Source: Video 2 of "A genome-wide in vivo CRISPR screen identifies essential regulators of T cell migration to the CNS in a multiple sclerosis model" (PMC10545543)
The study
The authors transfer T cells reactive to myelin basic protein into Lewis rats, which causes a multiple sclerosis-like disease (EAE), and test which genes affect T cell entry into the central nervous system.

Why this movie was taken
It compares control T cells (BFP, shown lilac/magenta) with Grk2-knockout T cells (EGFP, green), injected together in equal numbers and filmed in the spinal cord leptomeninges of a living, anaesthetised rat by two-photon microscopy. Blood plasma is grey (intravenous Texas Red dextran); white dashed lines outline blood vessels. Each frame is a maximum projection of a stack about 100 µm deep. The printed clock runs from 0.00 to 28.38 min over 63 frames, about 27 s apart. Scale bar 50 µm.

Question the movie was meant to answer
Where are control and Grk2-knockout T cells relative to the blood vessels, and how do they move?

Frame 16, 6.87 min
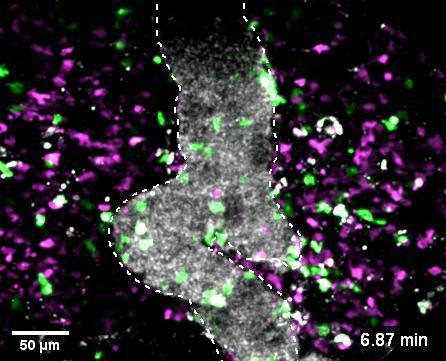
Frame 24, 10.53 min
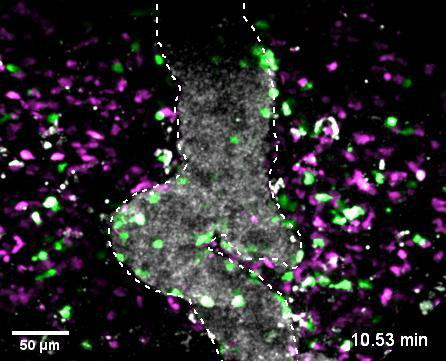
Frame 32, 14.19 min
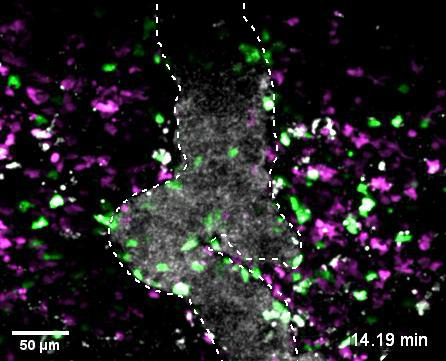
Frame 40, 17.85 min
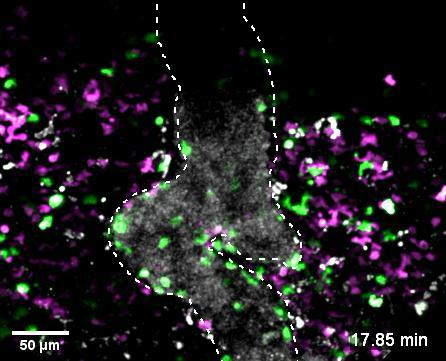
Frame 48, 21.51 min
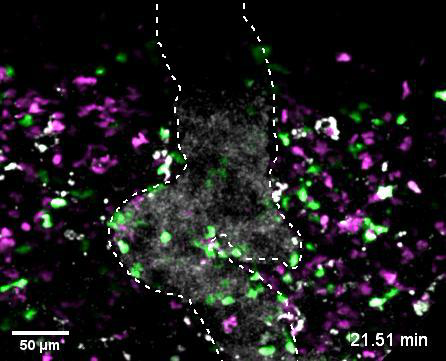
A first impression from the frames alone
Knockout signal sits in the hollow of a corner phagocyte for much of 8-20 min, before the best candidate exit at the same place. Seen: EGFP signal lies inside or against the horseshoe of dextran at this corner in most sampled frames from about 7.8 min to 20 min. Around 21 min a knockout profile spans the adjacent outline and another lies beside the dextran. Inference: a knockout T cell may be held or engulfed, or several may visit in turn. This matters because the cell that later moves about 25 µm into the tissue could be this extravascular partner leaving the phagocyte rather than a cell crossing the wall. It also mirrors the dextran ring beside the trunk that holds control signal, so long phagocyte contact may occur in both genotypes.

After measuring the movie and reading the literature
Parked knockout T cell is not the leaver
In one movie, one knockout T cell stayed beside a dextran-filled, phagocyte-like body for about 24 minutes and then moved off, while a second knockout cell came from the vessel edge and passed over the same body into the tissue.

First, what could not be tested. The movie is a maximum projection with no phagocyte marker, so neither 3D contact, engulfment, nor the exit cell's passage from the lumen can be proved. The trace of the exit cell fails before frame 45.

The reader saw knockout (KO) signal in the hollow of a dextran-filled body at the corner between trunk and outer bulge, and feared that the cell later seen entering the tissue was this partner leaving. The observation is right and understated. The feared identity is contradicted.

One green cell is beside the dextran from frame 1, not frame 18. It touches the right-hand bead, sits in the horseshoe in frames 12-33, slides down the right limb in frames 35-47 and separates around frames 53-55. An EGFP component is present in 63 of 63 frames. Tracking nearly broke at frames 38-40 under a lilac cell, but a rerun at lower threshold finds one sizeable green component in every frame from 34 to 44, with small steps. Its dimming follows the amount of saturated dextran around it (Spearman -0.78), and it later brightens, detaches and elongates. That favours reversible contact over ingestion; brief wrapping remains possible.

The exiting cell is a second cell. It appears dim near the outline in frames 45-46, passes over the dextran and moves about 26 µm by frame 55. In 8 of 8 frames, 47-54, both cells are separate, and the first stays behind. Half of the reader's refutation test is therefore met: the companion stays. The other half, a continuous lumen-to-tissue track, is not.

Several measurements weaken any claim that the contact is special. KO tracks away from dextran are confined as long (59 frames), and median confinement is 10 frames both near and away. KO enrichment beside dextran survives removal of the corner (0.40 vs 0.24), yet only 8 of 14 bodies exceed their own surroundings. In the other movie, 0 of 16 bodies hold KO signal beyond 5 frames. Control signal persists in the ring beside the trunk, but crowding makes that uninformative.

The paper does not report or plot these contacts; Fig. 4 shows unmarked white bodies and counts only location, speed and path. Prolonged, non-arresting contact of MBP-specific T cells with leptomeningeal phagocytes is known (PMC5116921). What remains is one well-followed KO example and the removal of one objection to the candidate exit.

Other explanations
1) The exiting cell is the phagocyte's partner: against, both are separate in 8 of 8 frames; needs an unseen swap at frames 45-47 (about 0.05). 2) Several KO cells visit in turn: brief extra profiles do occur (frames 22-23, 26-31), but a green component is in place in every frame with small steps, also across 38-40 (about 0.15). 3) Engulfed or dying cell: signal loss tracks dextran masking, then recovery, detachment and elongation; transient wrapping in frames 12-33 not excluded (about 0.2). 4) Slow cell overlapping the body by chance in projection: for it, equally long confinement occurs away from dextran (59 frames at (392,118), 50 at (313,242)), so dwell alone is no proof; against it, the cell follows the limb of the body (about 0.25). 5) Bleed-through or autofluorescence: against, the green leaves while the dextran stays (below 0.03).

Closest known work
PMC5116921 (review; passages opened): MBP-specific T cells in rats leave leptomeningeal vessels, scan the abluminal surface and meet phagocytes that present antigen; contacts are longer than for MOG-specific cells but do not fully arrest them. Its Fig. 2 marks perivascular phagocytes with intrathecal Texas Red dextran in mice. Same: T cell specificity, site, dextran-labelled phagocytes, prolonged non-arresting contact. Left as new: only that one Grk2-KO cell does this, followed for about 24 min with a second KO cell passing. PMC10151683, PMC6365440 and PMC4268825 were seen in search results only. The primary rat papers behind the review were not opened.

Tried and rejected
An automatic lumen mask swallowed the corner; replaced by a polygon approximating the dashes. Occupancy of control cells is high by crowding alone (random-point median run 12, p95 41, p99 63 frames), so the control signal in the ring beside the trunk (occupancy 0.98, run 47; present by eye in 16 of 16 sampled frames) is weak evidence of contact. For KO, random-point runs were median 4, p95 22, p99 35; the companion's fixed-disc run was 35. KO dwell near versus away: no difference, although the method recovered the companion as a 58-frame track. Tracing the exit cell back into the lumen was tried and failed before frame 45.

